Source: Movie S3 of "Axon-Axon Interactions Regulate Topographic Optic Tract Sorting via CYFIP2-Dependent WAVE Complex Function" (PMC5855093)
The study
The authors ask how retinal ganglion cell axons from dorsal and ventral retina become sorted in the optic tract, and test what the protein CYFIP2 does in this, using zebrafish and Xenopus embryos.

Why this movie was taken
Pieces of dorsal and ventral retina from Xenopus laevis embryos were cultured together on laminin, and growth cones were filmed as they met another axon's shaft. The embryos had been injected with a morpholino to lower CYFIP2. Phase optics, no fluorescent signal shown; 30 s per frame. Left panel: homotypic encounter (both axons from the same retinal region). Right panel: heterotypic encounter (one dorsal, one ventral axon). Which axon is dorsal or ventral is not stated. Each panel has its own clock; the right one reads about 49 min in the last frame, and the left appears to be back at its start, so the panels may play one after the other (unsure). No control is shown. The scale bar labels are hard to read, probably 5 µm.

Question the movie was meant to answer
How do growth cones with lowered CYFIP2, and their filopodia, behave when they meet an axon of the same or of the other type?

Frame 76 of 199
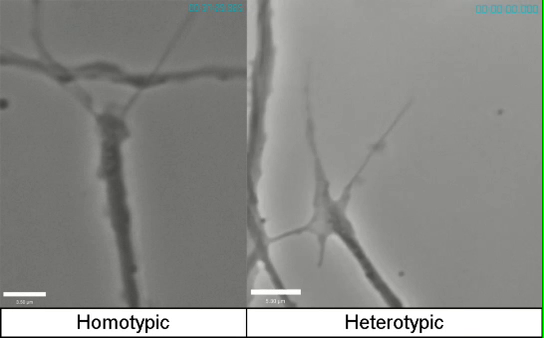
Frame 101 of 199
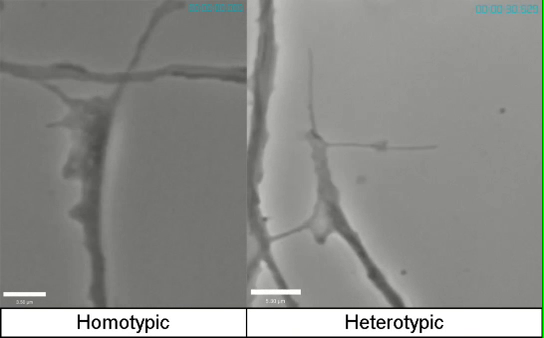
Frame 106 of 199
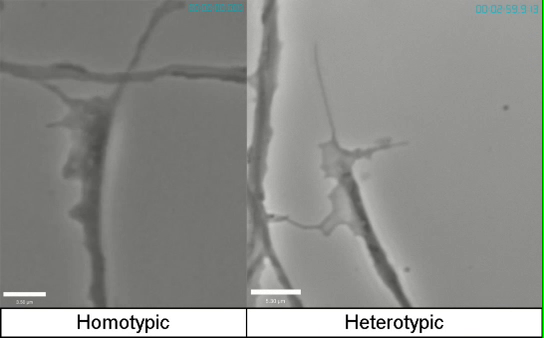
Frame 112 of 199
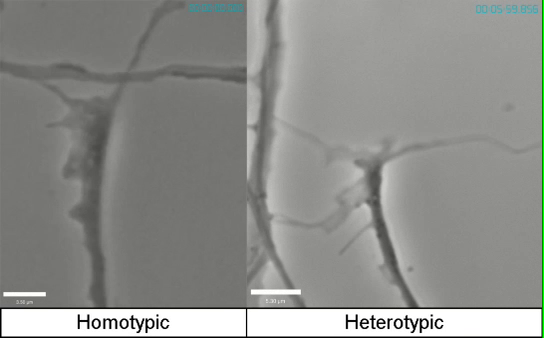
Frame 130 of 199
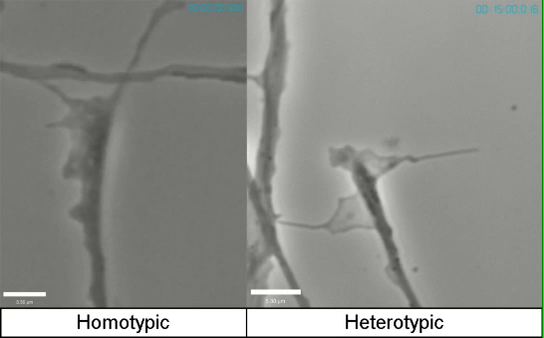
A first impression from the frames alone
A long filopodium swings about its swelling like a rigid rod as the growth cone front moves forward. Seen: within the first 30 s the segment inside the swelling and the segment outside it both turn by roughly 55-60 degrees (my estimate from the sheets). The outer segment keeps about the same length and the swelling keeps its place on the substrate. At 1 min the filopodium kinks at the swelling. Inference: the swelling is a real mechanical link, probably a laminin adhesion along the filopodium's length, and the bundle is stiff enough to carry rotation across it. The junction between the two leading filopodia moves forward along one of them by several micrometres in this interval. This looks like a fork closing up, or membrane flowing along an existing filopodium, more than ordinary leading-edge growth. It argues against the swelling being only debris at this stage. Alternatives: one filopodium retracted and another grew in 30 s, or the first image was taken earlier than the clock says.

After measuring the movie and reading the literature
Filopodium turns while crossing a fixed speck
In one filmed nerve growth tip, a thin finger changed direction by 50-60 degrees in one 30-second step while still crossing a dark spot stuck to the dish; it may have been held there, but its two sides turned together in only 1 of 4 steps, so it did not behave as a lasting rigid rod.

First, what is missing. This is one event in one filopodium of one growth cone. Whether the filopodium was stuck to the dish, and what turned it, cannot be tested in phase images 30 s apart. The test of the rigid-rod claim that could be run went against it: the two parts turned together in 1 of 4 steps.

A growth cone explores with thin filopodia that can stick along their length. The first reader saw one turn about its 'swelling'. The change of direction is there. The heterotypic panel is a held still until frame 100, and its clock then jumps to 30.5 s. In that step the inner part turns 59 degrees and the outer part 52, or 55 and 59 by a second method. The outer part measures 57 then 54 pixels, about 5.5 um. The fork between the leading filopodia moves about 6 um. Drift settles smoothly, although the first step is the largest.

The swelling belongs to the dish. Its offset from an unrelated speck stays within a few pixels from frame 100 to 170, and it sits alone later with the same shape. It is debris or a footprint, and at most the place where the filopodium was held.

Holding is plausible and unproven. The path crosses the speck in 5 of 5 frames, though the tracer is drawn to dark spots. A clear bend is there in 2 of 5 frames. A second speck under the filopodium was left behind in the first step, so crossing a speck does not by itself mean holding. After the first step the outer part swings 20-27 degrees while the inner part hardly moves, as a loose end would.

Replacement is the main rival, about 25%. At mean speeds near 0.12 um/s (Fig. S2), losing 13 um and growing 11 um in 30 s is too fast, yet an 11 um filopodium does appear within one step at frame 141. Chance overlap is about 15%, a timing artefact about 5%, and a held, re-aimed filopodium about 55%.

No similar event was noticed in sampled frames of Movie S2; the other three movies opened were no test. The source paper shows the starting shape in Fig. 3C, skips this step and measures other things. The nearest paper opened reports fibroblast filopodia whose free distal ends bend and move sideways beyond a shaft adhesion. Two closer neuronal papers could not be opened. Only the setting is new, and interest is low.

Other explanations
A. Retraction and regrowth between frames 100 and 101, about 25%. For: a filopodium of about 11 um is present in frame 141 and not visible in 140, by growth or by coming into focus. Against: the old one must also vanish, and the new one must cross the same speck and end with nearly the same outer length.
B. Chance overlap of an unattached filopodium with debris, about 15%. For: the speck is debris or a footprint, a second speck was crossed and left, and 3 of 5 frames show no clear bend. Against: five paths at different angles share the point; two bend there.
C. Frame-order or time-gap artefact, about 5%. For: frame 100 is the held still, its filopodial tips are faint, and its drift step is the largest. Against: clock, smooth settling, ordinary frame change (2.61), and Fig. 3C shows the same shape at 00:00.
D. Swelling as part of the filopodium: excluded by its persistence when nothing crosses it.
E. Active twisting of the filopodium (PMC8960877, abstract only): not needed, not testable at 30 s.

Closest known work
Nearest opened: PMC4167701 (passages): fibroblast filopodia with shaft adhesions; a non-adherent distal section bends or moves laterally while the more proximal adhesion stays. Same: shaft hold with a mobile distal end. What is left as new is only the setting: one retinal growth cone on laminin, an unlabelled speck, and a fork that moves as the direction changes.
PMC5478281 (passages): axon shafts zipper at a moving vertex; similar geometry, but between axon shafts and not filopodia of one growth cone.
Abstract only: PMC8960877 (filopodia rotate and coil); PMC5651867 (multi-cycle elongation with change of direction).
Tried, not available: PMC6758076 (shaft adhesions control lamellar extension) and PMC1300720 (lateral movement of filopodia across neuronal growth cones), checks. By title these are the nearest neuronal work and may already cover this, so no claim of novelty is made.

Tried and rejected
Large time gap or splice: not supported. Swelling as organelle or varicosity: rejected. Lasting rigid coupling: rejected, 1 of 4 steps. First tracing script failed and was rerun. The second speck's template track is reliable only to about frame 107. The breakpoint in 103 lies 45 px out and is not a kink at the speck. Circle-sampled outer angles at 105-106 have low contrast and were not used; circle sampling gives the 103 outer angle as 21 and the inner as 17, so the outer swing there is about 21 rather than 27 deg.

